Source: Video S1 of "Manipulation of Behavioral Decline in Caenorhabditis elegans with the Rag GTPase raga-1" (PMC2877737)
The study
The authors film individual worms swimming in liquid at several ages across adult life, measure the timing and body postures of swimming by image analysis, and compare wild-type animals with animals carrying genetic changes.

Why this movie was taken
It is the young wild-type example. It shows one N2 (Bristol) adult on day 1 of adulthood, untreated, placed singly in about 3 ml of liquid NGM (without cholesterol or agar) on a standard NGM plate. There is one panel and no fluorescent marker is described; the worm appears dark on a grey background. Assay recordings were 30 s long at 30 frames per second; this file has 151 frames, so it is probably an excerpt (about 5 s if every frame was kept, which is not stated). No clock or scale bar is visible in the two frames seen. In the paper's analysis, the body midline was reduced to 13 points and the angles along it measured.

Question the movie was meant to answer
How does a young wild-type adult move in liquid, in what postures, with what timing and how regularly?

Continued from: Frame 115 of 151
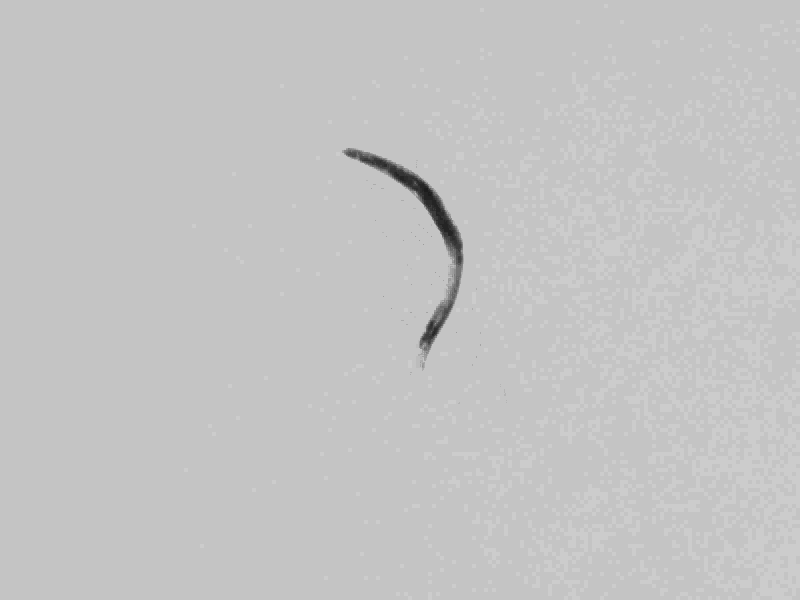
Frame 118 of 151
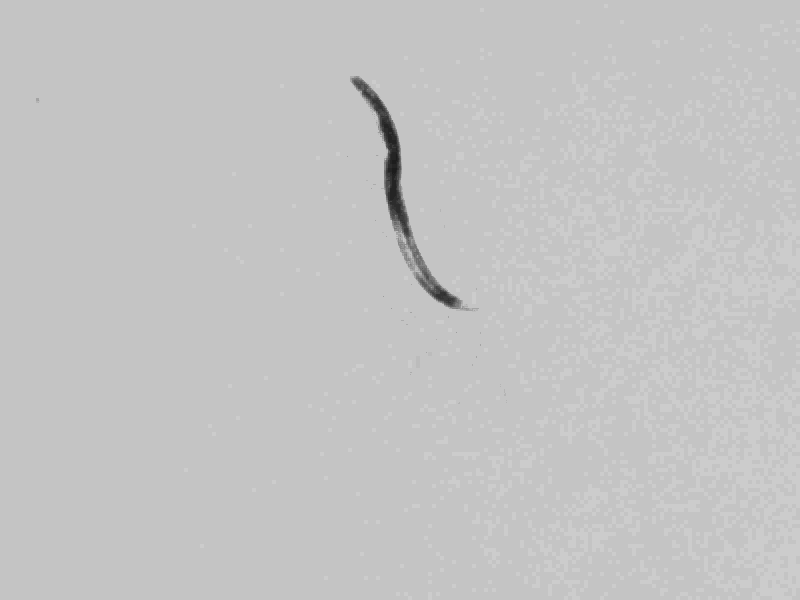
The worm hands its bend to the opposite muscle in the tapered half while the blunt half is still releasing the old one. The clear tip leads again: the tapered half is straight by frame 116–117, and by frame 118 it curves fully the other way while the blunt third keeps a weakened old bend. In these three frames (0.1 s if every frame was kept) the whole worm is displaced by about a seventh of a body length, but a speck in the liquid is shifting the same way at the same pace. The dish or fluid therefore probably moved, and the displacement is neither progress nor recoil.

This S recurs 16–17 frames after frame 102's. Since frame 31, five such cycles average about 17 frames, or 1.7 Hz, and individual cycles vary only between roughly 16 and 19 frames. Motor circuit timing therefore fluctuates narrowly around a steady mean.

The pale internal patch, perhaps gonad, moves from the concave to the convex side of the bend without switching flanks, again indicating no roll.

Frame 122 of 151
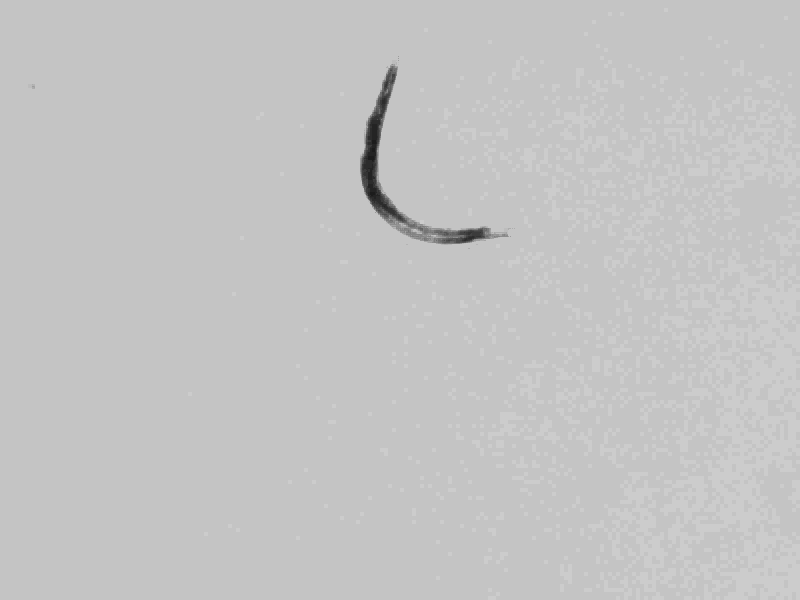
The worm finishes this reversal by clearing the old bend from its blunt end, then lingers near the top of the stroke as the next one begins at the tapered end. The blunt hook shrinks by frame 119 and is straight by 120–121, while the new bend deepens in the trunk. Posture then changes more slowly, and by frame 122 the tapered half is uncurling while the trunk stays sharply bent. Muscle near the tip is probably already releasing, or being opposed, before trunk muscle has finished its stroke.

This C turns through roughly 120° at frame 121. It is deeper than the 85–100° bends seen on this side at frames 71 and 105, and about equal to the preceding opposite bend. The side difference has almost vanished in this cycle, so stroke depth fluctuates, perhaps around a modest average dorsal–ventral bias.

The posture resembles frame 106's, giving another cycle of about 16 frames, or nearly 1.9 Hz if every frame was kept. The wave still starts at the tapered, probably head, end.

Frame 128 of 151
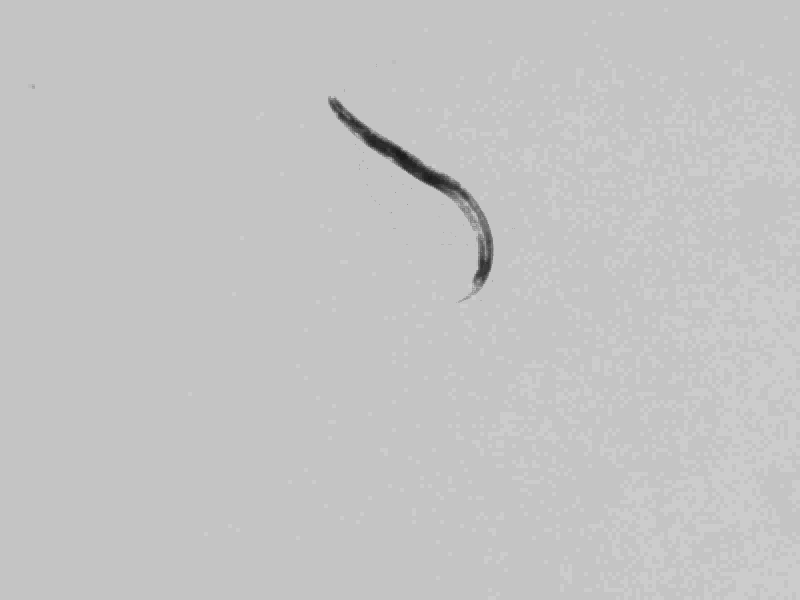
The worm completes another handover of bending, and its speed is uneven along the body. The tapered half uncurls almost straight within one frame while the trunk holds its bend, then curves the other way by frames 125–126. The blunt half keeps the old curve until about frame 126 and is nearly straight by frame 128, leaving this J. It thus lags the tapered half by about five frames (0.17 s if every frame was kept), a little over a quarter of a cycle. Muscle there probably stays engaged until the neighbouring region has changed sides.

This J comes about 17 frames after frame 112's. Seven cycles since frame 7 span about 121 frames, or 1.7 Hz, so the rhythm still shows no run-down.

The fine tip again hooks into its sweep. If it is the head, neck and head muscle probably start each wave there and steer it, which fits a tip that leads its neighbours instead of trailing them.

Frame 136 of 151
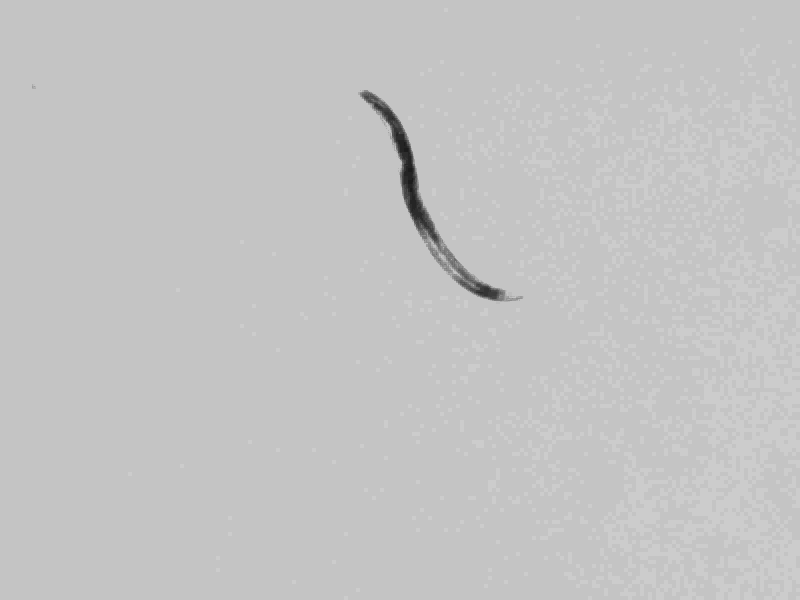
The worm completes the bend and reverses it again, with a late, abrupt takeover after a slower hold. From the J, the blunt half rounds by frame 131 into a broad C of roughly 145°, while the tapered half begins to uncurl. Its release stays gradual until frame 133. It then swings nearly straight by frame 135 and curves the other way by 136, while the blunt third still holds the old bend. Muscle in the blunt half probably keeps shortening while tension near the tip falls, until opposing muscle there, perhaps helped by cuticle recoil, throws that end across.

This C is deeper than the 120° bend one cycle earlier on the same side, which supports stroke-to-stroke fluctuation in depth rather than decline.

The S recurs 18 frames after frame 118's. Six cycles since frame 31 average 17.5 frames, or 1.7 Hz if every frame was kept, so the mean rhythm holds although single periods vary. A speck in the liquid has been still since about frame 121, and against it the worm advances toward its tapered end, as a forward swimmer led by its head would.

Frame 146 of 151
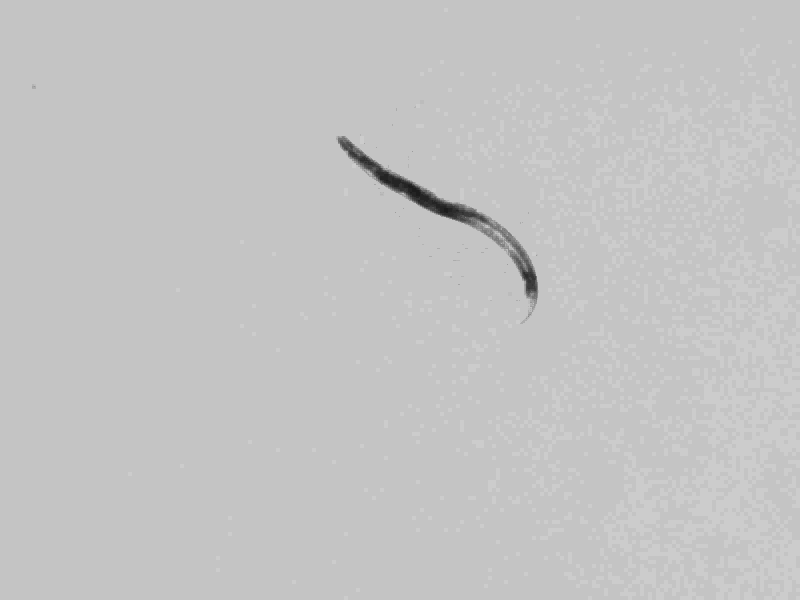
The worm drives its deepest bend yet, on the side I earlier called shallower, then reverses it from the tapered end as before. The S rounds into a C of roughly 160° at about frame 140 and is held until about 141. Within two frames (0.07 s if every frame was kept) the tapered half then swings straight. It crosses over at 143–144, and by 146 the blunt half has nearly straightened, leaving a J. Opposing muscle is probably recruited near the tip while the trunk still holds its contraction.

This depth shows that any dorsal–ventral bias is not fixed, although most earlier cycles bent deeper the other way. Deep bends also tend to last longer: about 10 frames here and around frame 46, against about 8 for the 120° bend near frame 114. Stretch feedback may end each stroke, but these few cycles cannot establish that.

The J recurs 18–19 frames after frame 128's; eight cycles since frame 7 average about 17.5 frames, still about 1.7 Hz.

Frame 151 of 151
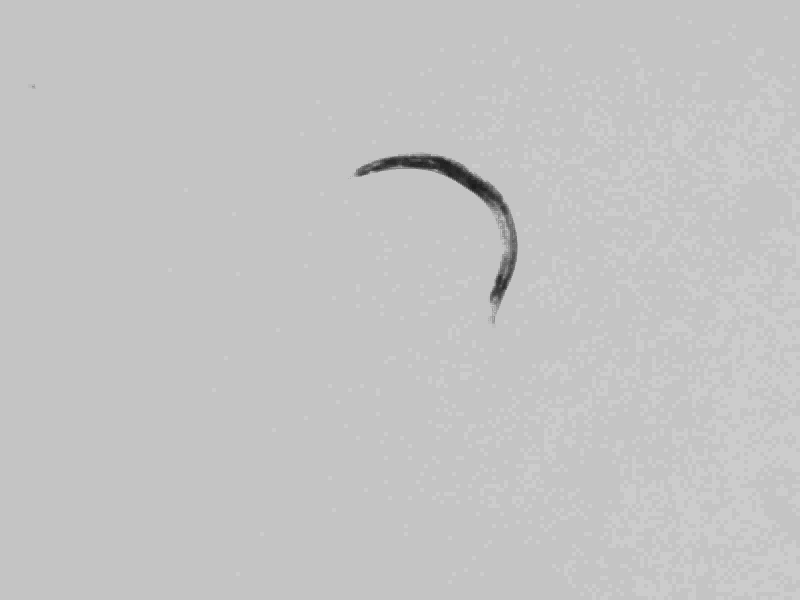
The worm carries its last bend into the blunt half while the tapered half begins to let go, ending the clip on the same sequence with which it began. From the J, the blunt half rounds steadily into a broad C of about 140–145° by frames 149–150. Meanwhile the fine tip loses its hook by frame 149, and by 151 the region next to it is opening. Muscle in the blunt half is probably still shortening as tension falls near the tip.

A similar C formed around frame 131, so this cycle took about 18–19 frames. Over roughly eight cycles, the young worm therefore kept its segmental order almost fixed at a mean near 1.7 Hz (if every frame was kept), while period and depth fluctuated without visible run-down.

Relative to the speck, the worm has moved about one body length toward its tapered end since frame 1. Waves that start at the leading end and travel back along the body are what drive forward swimming, so the tapered end is probably the head and its clear tip the pharyngeal region. The sharp end of the dark contents before the tip would also suit a tail, so this is not proven.

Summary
The young adult swims by shortening body wall muscle on one side while the opposite side relaxes, then switching sides. Other work attributes this to cholinergic excitation, cross-inhibition by GABAergic neurons and stretch feedback. No nerve or muscle activity was imaged here. In this worm, every reversal starts at the tapered, clear-tipped end, probably the head, and the blunt third follows the tapered half by about 5 frames, a little over a quarter of a cycle. The body passes through a brief S (frames 31, 76, 118), a J (7, 112, 128) and a broad C (46, 151). About eight and a half cycles fit into 5 s if every frame was kept. They average 17.6 frames, about 1.7 Hz. Single cycles last roughly 16.5–19 frames, the longest around frames 31–58 and at the end. Bends turn through about 85–165°, the deepest near frame 140 (4.6 s). The rhythm does not run down.

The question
This young wild-type worm swims continuously with alternating, mostly single-curve bends. C shapes (frames 1, 46, 151) are linked by J shapes and short-lived S shapes (76, 118), because only about half a wave fits along the body. Segmental order is almost fixed. Period is regular around 1.7 Hz (varying by about 5% from cycle to cycle), while bend depth varies more. One side is deeper on average (about 138° against 117°), but not in the last two cycles. I saw no pause and no change of wave direction.

The movie answers posture, sequence and short-term regularity clearly. Absolute rate depends on an unstated playback sampling, and one worm for a few seconds cannot define the young population or show ageing.

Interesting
1. Waves start throughout at the clear-tipped end, and the worm advances about one body length toward that end, roughly 0.12 body lengths per cycle, relative to a speck, including in stretches when the speck is still. If that end is the head, this is ordinary forward swimming, the likelier reading: the clear end also leads in the other clips of this study, where a transparent head can look like a fine spike, and wild type swims in reverse only about 1–2% of the time (PMC4102393). The clear region is shorter here than in the young mutants, and the blunt end is dark to its tip, so a tail is not excluded. I am sure of wave direction and fairly sure of travel and of the head. Test: identify the pharynx at higher magnification, and image A- and B-type motor neuron calcium.

2. Deeper bends last longer: the two deepest, near frames 46 and 140, held their side for about 10 frames, shallower ones for about 8. Stretch feedback might end each stroke, or a longer stroke may simply have more time to deepen. Confidence is moderate for the link over eight cycles, low for the cause. Test: correlate depth with duration over full recordings, in wild type and proprioception mutants, and at different viscosities.

3. The tapered half unbends about 40% faster than it bends, so bending fills more of each cycle than straightening. Bending slower than straightening has been reported for the head during forward locomotion and explained by a stretch-triggered switch (PMC8560089); cuticle recoil could add to it. Confidence is moderate for the timing, low for the cause. Test: compare muscle calcium with curvature, and use cuticle mutants or brief optogenetic muscle relaxation.

